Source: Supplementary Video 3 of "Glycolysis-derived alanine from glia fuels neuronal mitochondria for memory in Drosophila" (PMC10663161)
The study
The authors use genetics, behaviour and live imaging in adult Drosophila to ask how glucose and its derivatives are handled by glial cells and neurons of the olfactory memory centre during memory formation.

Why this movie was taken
It illustrates how glucose level in cortex glia is measured. The low-affinity glucose sensor iGlucoSnFR (single channel, green, brighter when glucose is higher) is imaged by two-photon microscopy (905 nm) in the exposed brain of a living female fly. The caption gives the driver as 13F02-LexA, which the methods use for mushroom body neurons; the methods give 54H02-LexA for cortex glia. Validamycin A (ValA), a trehalase inhibitor, is added to the saline on the brain at about 100 s (4 mM final; label '+ ValA'). One image per second; printed clock 1 to 999 s. Single panel; no scale given. Training condition and any RNAi are not stated.

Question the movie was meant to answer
Does the sensor signal in the labelled cells change over the recording, before and after ValA is applied, and if so how, when and where?

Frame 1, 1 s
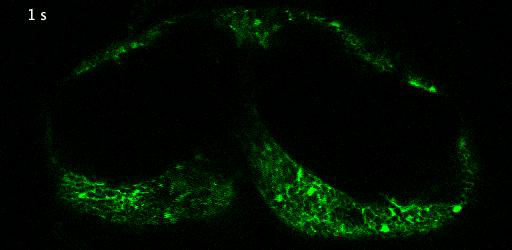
Cortex glia ensheath the neuronal cell bodies in the rind of the fly brain, and the sensor here most likely reports glucose inside them. It traces a honeycomb around small dark holes the size of somata, as cortex glia do around mushroom body neurons (PMC12727536), fills the cell-body rind of both hemispheres and the midline, and leaves the central neuropil dark. Mushroom body neurons can also look like rings, with cytoplasm around a dark nucleus, but in the study's own recording with 13F02 they light up only as one compact soma cluster per hemisphere. Label around the whole brain therefore fits 54H02 better than the 13F02 driver in the caption. The thicker rind on one side of each hemisphere probably includes the Kenyon cell bodies, whose axons form the memory centre.

Insect blood carries sugar largely as trehalose (PMC8790523), which trehalase splits into two glucose molecules. From other work, glia take up blood sugar, use much of it in glycolysis and pass fuel to neurons. Glucose in these cells therefore reflects supply minus consumption and export. ValA should cut the trehalose-derived supply, so any later change in signal would show how far that balance depends on it.

The glia are now at baseline, before the drug, with detectable sensor signal throughout the mesh. Brighter patches and the brighter hemisphere may reflect sensor expression, glial thickness or focal depth, so one frame cannot rank glucose between regions.

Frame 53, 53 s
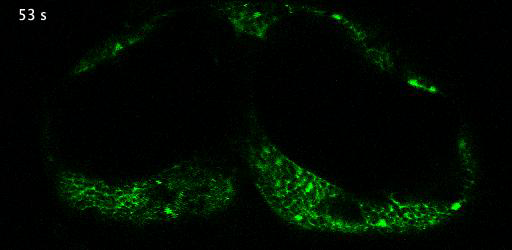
The cortex glia hold a roughly steady glucose signal through this pre-drug minute. After a drop of about a tenth in the first few seconds, most likely motion or the start of scanning, both hemispheres keep their mesh around the cell bodies within about 3% of the same overall strength, with no progressive fall shared across the rind. This is what we would expect if sugar supply roughly matches glycolysis and export, although a steady signal cannot show how fast glucose is turning over.

The one gradual change is anatomical: in the brighter hemisphere, a sensor-free gap within the thick rind widens while the mesh around it stays lit, and some bright patches fade as others appear nearby. The brain also slides slowly sideways and bobs every several seconds, so the living tissue is probably moving through the focal plane. The gap may be a neurite tract or a piece of neuropil, which cortex glia do not fill, rather than glia losing glucose. Any ValA effect should therefore be judged across the whole mesh, not from single patches.

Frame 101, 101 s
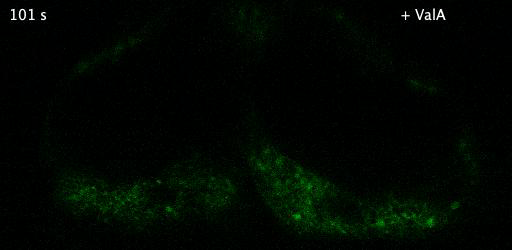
The cortex glia keep a steady glucose signal right up to 99 s, with the mesh sharp and the same patches bright in both hemispheres. The sensor-free gap stops widening, and only the medial rind of the weaker hemisphere brightens slightly, which fits the slow depth drift better than a local glucose rise. The baseline is therefore stable just before the drug.

At 101 s, as ValA goes on, signal falls by about half across the whole rind, but this is probably not glia running out of glucose. The honeycomb blurs as it dims, while several bright patches stay in place, so adding the drug has probably disturbed the saline or focus. A true glucose fall should dim the glial sheaths without smearing them.

The timing also argues against a drug effect: ValA must first diffuse in and block trehalase, then existing glucose must be consumed or exported, probably over a longer time. A small early fall could be hidden here, so the test is where the signal settles once the mesh is sharp again.

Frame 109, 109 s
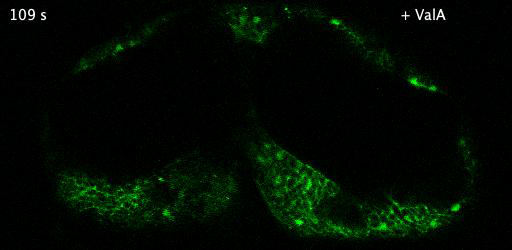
The cortex glia still hold most of their glucose signal about 8 s after ValA goes on, so the drop at 101 s was not depletion. Signal bottoms at 103 s, at a little over a third of baseline, and the mesh is still smeared and dim at 105 s, but by 109 s both hemispheres brighten together and thin glial sheaths again outline dark somata. A sugar pool losing its trehalose supply would not be expected to refill within about six seconds, whereas an optical disturbance would clear this way, restoring sharpness and signal at once.

The persisting signal could mean that ValA has not yet reached trehalase, that the glia use their glucose slowly, or that free glucose still enters from elsewhere; these frames cannot separate the three. Recovery is not complete: the rind is still about a tenth below its pre-drug signal and slightly less sharp, and the medial rind of the weaker hemisphere stays fainter and less resolved, probably because it lies slightly off the focal plane. This frame is therefore not yet a firm baseline for judging slow drug effects.

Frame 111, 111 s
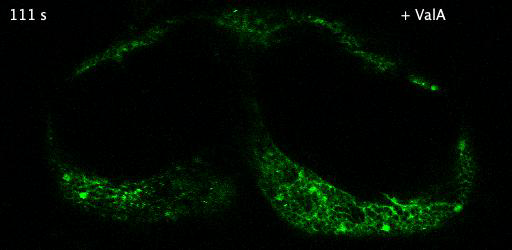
The cortex glia show no clear glucose response in these 2 s; the brain has probably moved in depth, bringing a different layer of rind into view. In the brighter hemisphere, the sensor-free gap is now almost bridged by sharp glial mesh around dark somata, leaving only a small hole. Glia could not grow into that space so fast, and a glucose rise would brighten existing sheaths rather than redraw them. The gap is therefore probably a tract or piece of neuropil present only at certain depths, as suspected earlier.

Regions also change in opposite directions: the medial rind of the weaker hemisphere loses about a quarter of its signal and the isolated lateral strip more than a third, while the lateral thick rind of the brighter hemisphere gains about a third. This fits a tilt or shift better than trehalase block, which should lower glucose broadly. A glial process reaching toward the neuropil also sharpens, perhaps sheathing a neurite bundle.

The layer now resembles the one at 1 s more than the one just before the drug, with the same small gap and the same process. The jump has probably undone the slow drift of the baseline period.

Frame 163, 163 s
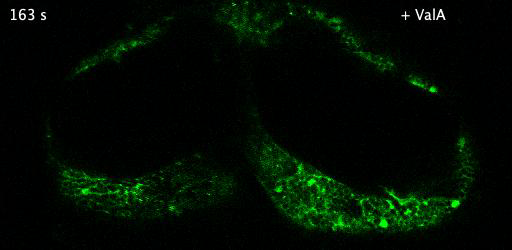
The cortex glia keep their glucose signal through the first minute of ValA. Across both hemispheres the mesh around the somata stays about as bright as at 111 s, with no shared decline, and it stays sharp enough in the brighter hemisphere that a broad fall should show. Because the sensor has low affinity, saturation is also less likely to be hiding one. ValA may still be diffusing in, or existing glucose and sugar entering by other routes may be covering consumption; the frames cannot tell which.

Local changes go in opposite directions. A bright glial patch at the lateral end of the weaker hemisphere fades by about 137 s, while one at the lateral corner of the brighter hemisphere enlarges and the midline cluster broadens. The tissue also creeps slightly, so slow drift in depth probably explains these better than glucose shifts. The sensor-free gap stays a small hole, making this layer a better post-drug reference than 109 s.

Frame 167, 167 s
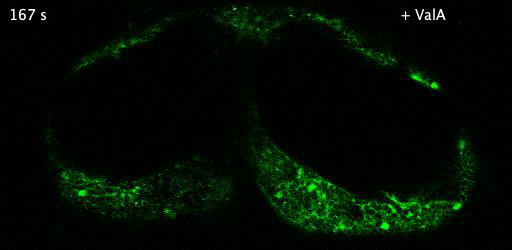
The cortex glia show no clear glucose change over these 4 s, about a minute into ValA. In the brighter hemisphere the same sheaths outline the same somata, the bright glial patches persist, and the sensor-free gap stays a small hole, so the imaged layer is nearly the same. The lateral mesh of the weaker hemisphere loses about a tenth of its signal at 165 s and regains about half of that by 167 s, while the medial rind of the brighter hemisphere holds. Trehalase block should not lower and restore glucose within seconds on one side only.

The rind also shifts unevenly: the thick rind and the isolated lateral strip of the brighter hemisphere both move outward, away from each other, as the strip brightens by about a quarter and the midline cluster dims and no longer reaches as far toward the neuropil. The living brain is probably flexing, perhaps from muscle or gut movements, and carrying glia in and out of focus. Flicker of this size sets a floor: a ValA effect must outlast it and appear in both hemispheres.

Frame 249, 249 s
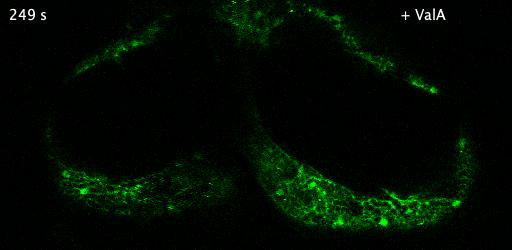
The cortex glia begin to lose sensor signal slowly across the whole rind, about one to two and a half minutes into ValA. Averaged over several seconds to cancel the flexing, the signal near 200 s is 2 to 3% below its level at 130 to 165 s, and by about 249 s it is about 6% below. The loss appears in both hemispheres: about 9% in the weaker hemisphere's lateral mesh, 8% in the lateral thick rind and in the thin rind across the neuropil, and 4% in the medial mesh of the brighter hemisphere. A broad, gradual fall is what trehalase block should produce once ValA has diffused in and glycolysis and export outrun supply. Bleaching could look similar.

The sheaths around the somata and the brightest glial patches persist, so most of the signal remains. The sharper dimming of the medial mesh at 249 s itself is something else: the midline cluster extends toward the neuropil and brightens along with the thin rind, while the thick rind draws inward and dims. That exchange between regions fits the brain tilting through the focal plane, superimposed on the slow decline.

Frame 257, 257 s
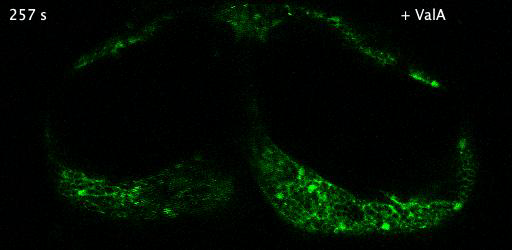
The cortex glia show no net glucose change over these 8 s, about two and a half minutes into ValA: the whole rind is equally bright at 249 and 257 s. In the brighter hemisphere, the medial mesh that had dimmed by 249 s is brighter again at 257 s, with the same bright glial patches and process at the neuropil edge, while the midline cluster and the thin rind across the neuropil dim by about as much. That brief dip was therefore motion, not depletion, because a pool cut off from trehalose should not rebound this way.

The tissue moves back as the signal returns: the midline cluster withdraws from the neuropil, the isolated lateral strip shifts outward, and the sensor-free gap becomes more distinct. This fits the brain flexing back through the focal plane. The weaker hemisphere also brightens a little. Beneath the exchange, the rind as a whole stays about 6 to 7% below its level at 130 to 165 s, so the slow loss that began in the previous minute has not been reversed.

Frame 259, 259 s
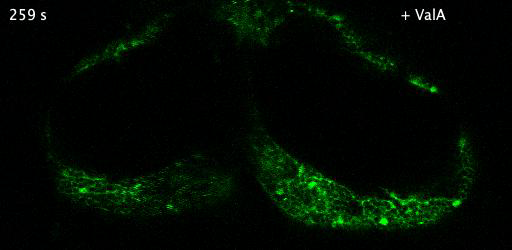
The cortex glia show no separate glucose response over these 2 s, a little over two and a half minutes into ValA. In the brighter hemisphere the same sheaths, bright patches and process at the neuropil edge persist, and the slow rind-wide loss of about 7% is far too gradual to show a further step here.

What changes is the brain's position. The thick rind and the isolated lateral strip of the brighter hemisphere draw toward each other again, the midline cluster extends further toward the neuropil, and the sensor-free gap narrows. This reverses the movement seen by 257 s and resembles the one at 249 s, so the brain is probably flexing repeatedly, perhaps pulled by muscle or gut. Signal follows the movement as before: the medial mesh and the weaker hemisphere lose about 6 to 8%, while the midline cluster and the thin rind across the neuropil gain more than a tenth. Opposite changes of this size within 2 s mark motion, and only averages over several flexes can show the glucose trend.

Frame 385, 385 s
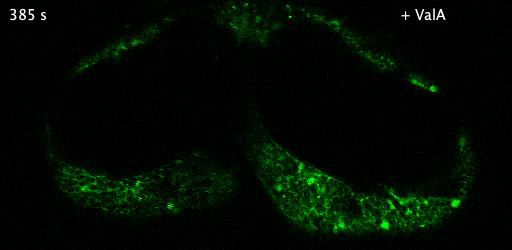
The cortex glia keep losing glucose signal slowly and broadly, nearly five minutes into ValA. Averaged over the flexing, the rind falls from about 93% to 86% of its level at 130 to 165 s, close to 3% per minute. The medial and lateral thick rind, the midline cluster, the weaker hemisphere's lateral mesh and the thin rind all dim together; only the faint medial rind of the weaker hemisphere hardly changes. The sheaths still outline the somata and stay about as sharp for their brightness as before, so defocus alone does not explain the fall.

A shared, gradual loss fits a pool whose trehalose supply has been cut below glycolysis and export, with ValA having had minutes to diffuse in. It is not a collapse: slow glucose use or residual trehalase activity could be holding most of the pool. Bleaching would also dim both hemispheres smoothly, though the rind showed no such decline in the minute and a half before the drug.

The brain keeps flexing every several seconds, and the sensor-free gap opens and narrows with it.

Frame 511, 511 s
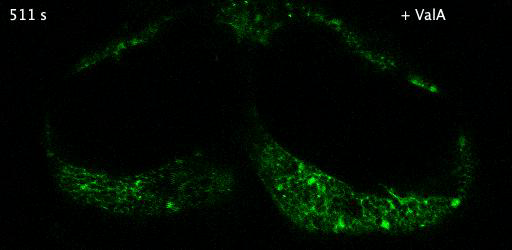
The cortex glia continue to lose glucose signal nearly seven minutes into ValA, though more slowly for part of this interval. Averaged over the flexing, the rind goes from about 86% to 82% of its level at 130 to 165 s, nearly pausing between about 390 and 460 s before falling again. The loss is shared by the brighter hemisphere's medial and lateral mesh, the weaker hemisphere's lateral mesh, the midline cluster and, most clearly, the thin rind across the neuropil, while the brightest glial patches and the process at the neuropil edge remain easy to see. A loss in both hemispheres fits trehalase block better than the one-sided flickers, with the remaining pool probably sustained by slow consumption or residual trehalase activity.

Single frames still jump by several percent as the brain flexes back and forth and the sensor-free gap changes shape, so the trend shows only over several flexes. Slow sensor bleaching could also produce a shared decline, but it would not readily pause and resume, whereas drift in depth could. Trehalase block is thus a likely but not proven cause.

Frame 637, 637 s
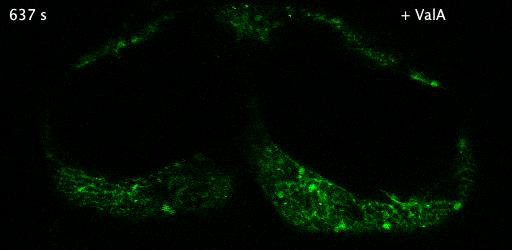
The cortex glia go on losing glucose signal slowly, nearly nine minutes into ValA. Averaged over the flexing, the rind falls from about 82% to 77% of its level at 130 to 165 s. The decline runs in parallel in both hemispheres: the medial and lateral mesh of the brighter one, the lateral mesh of the weaker one, the midline cluster and the thin rind all dim by a further 5 to 8 points, and only the faint medial rind of the weaker hemisphere holds. The sheaths still outline the somata and are as sharp for their brightness as before, so the cells are dimming rather than blurring.

There is no sudden step. A gradual fall fits a pool whose supply stays modestly short of glycolysis and export, as partial trehalase block could produce. Sensor bleaching would look similar, and without an untreated recording the two cannot be separated. The smaller bright patches along the outer edge and lateral corner, and the thinner process at the neuropil edge, are less telling, because the brain's flexing changes such compact structures from one frame to the next.

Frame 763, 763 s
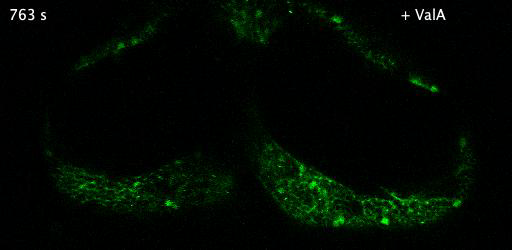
The cortex glia still keep nearly three-quarters of their early post-drug signal about eleven minutes into ValA, and the slow loss continues. Averaged over the flexing, the rind falls from about 77% to 73% of its level at 130 to 165 s, a little over 2% per minute. In the brighter hemisphere the same sheaths outline the same somata throughout, while the mesh and its central bright patches dim; the weaker hemisphere's lateral mesh, the midline cluster and the thin rind dim with them. Fine detail fades in proportion to the rest, which fits less glucose at the sensor, or bleaching, better than defocus.

The bright glial patches along the outer edge stay prominent, as compact, thick parts of the cells would even when the mesh around them weakens. The brain keeps flexing: at 763 s the midline cluster extends toward the neuropil and the thick rind draws inward, and brief dips shared by both hemispheres come and go within a few seconds.

The drain is therefore slow but persistent. Residual trehalase activity or slow consumption could keep it gradual, and bleaching may contribute.

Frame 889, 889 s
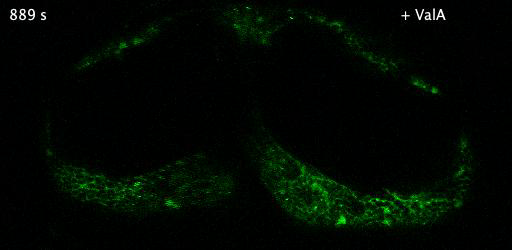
The cortex glia lose a little more glucose signal by about thirteen minutes into ValA, but here movement makes the loss hard to read. Averaged over the flexing, the rind goes from about 73% to 68% of its level at 130 to 165 s. The fall is no longer evenly shared: the medial mesh of the brighter hemisphere drops by about an eighth and the isolated lateral strip by about a fifth, while the lateral thick rind, the midline cluster and the thin rind barely change, and the weaker hemisphere's lateral mesh dims only slightly.

The layer in view is changing at the same time. From about 800 s the lateral thick rind is redrawn, with an outer bright patch splitting in two, a sheath near the neuropil edge brightening and the patch at the lateral corner fading, while the brain slides slowly sideways. Cells leaving the focal plane probably explain much of the local dimming. The weaker hemisphere also looks softer and streaked, as tissue moving during the scan would.

The broad drain may thus be slowing, perhaps because residual trehalase activity now nearly matches glycolysis and export, but the shift in depth leaves this uncertain.

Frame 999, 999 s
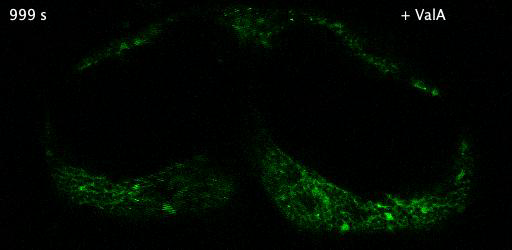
The cortex glia end the recording with about two-thirds of their early post-drug glucose signal, about fifteen minutes into ValA. Over this last interval the rind as a whole is nearly level, at 67 to 68% of its value at 130 to 165 s. The medial mesh of the brighter hemisphere and the midline cluster slip slightly, the lateral thick rind and the weaker hemisphere's mesh hold, and the isolated lateral strip keeps fading as it drifts outward. The process at the neuropil edge stays recognisable until 981 s, and sheaths still outline somata. Nothing here shows a faster drain; the fall has slowed, though a layer still shifting in depth could hide a small further loss.

Across the movie, the only steep drop came with the drug addition and recovered within about ten seconds. From two to three minutes onward the signal then declined by about a third, nearly steadily and in both hemispheres, without losing sharpness. This probably means that trehalase block leaves glucose supply below glycolysis and export, with residual activity or slow use sparing the rest. Bleaching or depth drift may contribute, and an untreated recording would be needed to say how much.

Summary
Cortex glia wrap neuronal cell bodies in the brain's rind. In other work glia take up blood sugar, partly as trehalose-derived glucose, consume it by glycolysis and supply neurons (PMC8790523). Their sensor signal therefore reports the balance of supply, consumption and export. Here the labelled honeycomb covers the whole rind, whereas the study's recording of mushroom body neurons with 13F02 shows only one compact soma cluster per hemisphere, so the cells are most likely cortex glia.

After a small drop in the first seconds, signal was steady until 99 s. As ValA went on it fell to little over a third by 103 s while the mesh blurred, and was back near baseline by about 109 to 111 s, so a disturbance of the saline or focus probably caused that drop. The signal was level at 130 to 165 s. It then declined slowly across both hemispheres: about 6% by 249 s, 14% by 385 s, 18% by 511 s, 27% by 763 s and 33% by 999 s, with little further fall after about 890 s. The mesh kept its relative sharpness, and the pool was not emptied.

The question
Yes: the labelled cells dim after ValA, slowly and broadly. Before the drug the whole rind shows no fall. The decline starts roughly 30 to 100 s after ValA and runs at about 2 to 3% per minute until about 890 s. It reaches 31 to 38% in most regions: the thick rind of the brighter hemisphere, the lateral mesh of the weaker one, the midline cluster and most of the thin rind. The faint medial rind of the weaker hemisphere loses only about 12%. A glucose fall after trehalase block is the likeliest reading, since its onset follows the drug and, in the study's companion recording, the glucose sensor ratio in mushroom body neurons also falls after ValA, with its two channels moving in opposite directions as bleaching of both would not.

The cause is not proven here. The sensor has one channel, the brain changed depth when the drug was added and again after about 800 s, and there is no untreated recording, so bleaching or drift may account for part of the loss. A low-affinity sensor also need not scale linearly with glucose, and no training effect can be judged.

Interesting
1. The glial signal falls gently for some 12 minutes, whereas in the companion recording the neuronal ratio falls most steeply between about 300 and 400 s and is nearly flat by about 440 s. The two sensors differ in affinity, so this may not mean a more durable glial pool. If it does, residual trehalase or slow use could sustain it; free glucose from the bath is less likely if the saline matched the group's usual one, which lists trehalose and sucrose but no glucose (PMC8885408). Confidence is moderate. The same sensor in both cell types, with glial trehalase knockdown and an untreated control, would tell.

2. Compact bright patches recur within the mesh, several at the same sites from 1 to 511 s. They could be glial cell bodies, where cytoplasm is thicker, or sensor aggregates; local high glucose is less likely. Confidence is low. A glial nuclear marker and a glucose-insensitive reference fluorophore would tell.

3. A branched process at the neuropil edge persists through most of the recording, and a sensor-free gap in the nearby rind opens and closes as the brain flexes every several seconds. Cortex glia may be sheathing a neurite bundle, and the gap may be a tract or neuropil crossing certain depths. I am fairly confident that the gap depends on depth, less so about the process. Volume imaging with a neuronal membrane marker would test both.

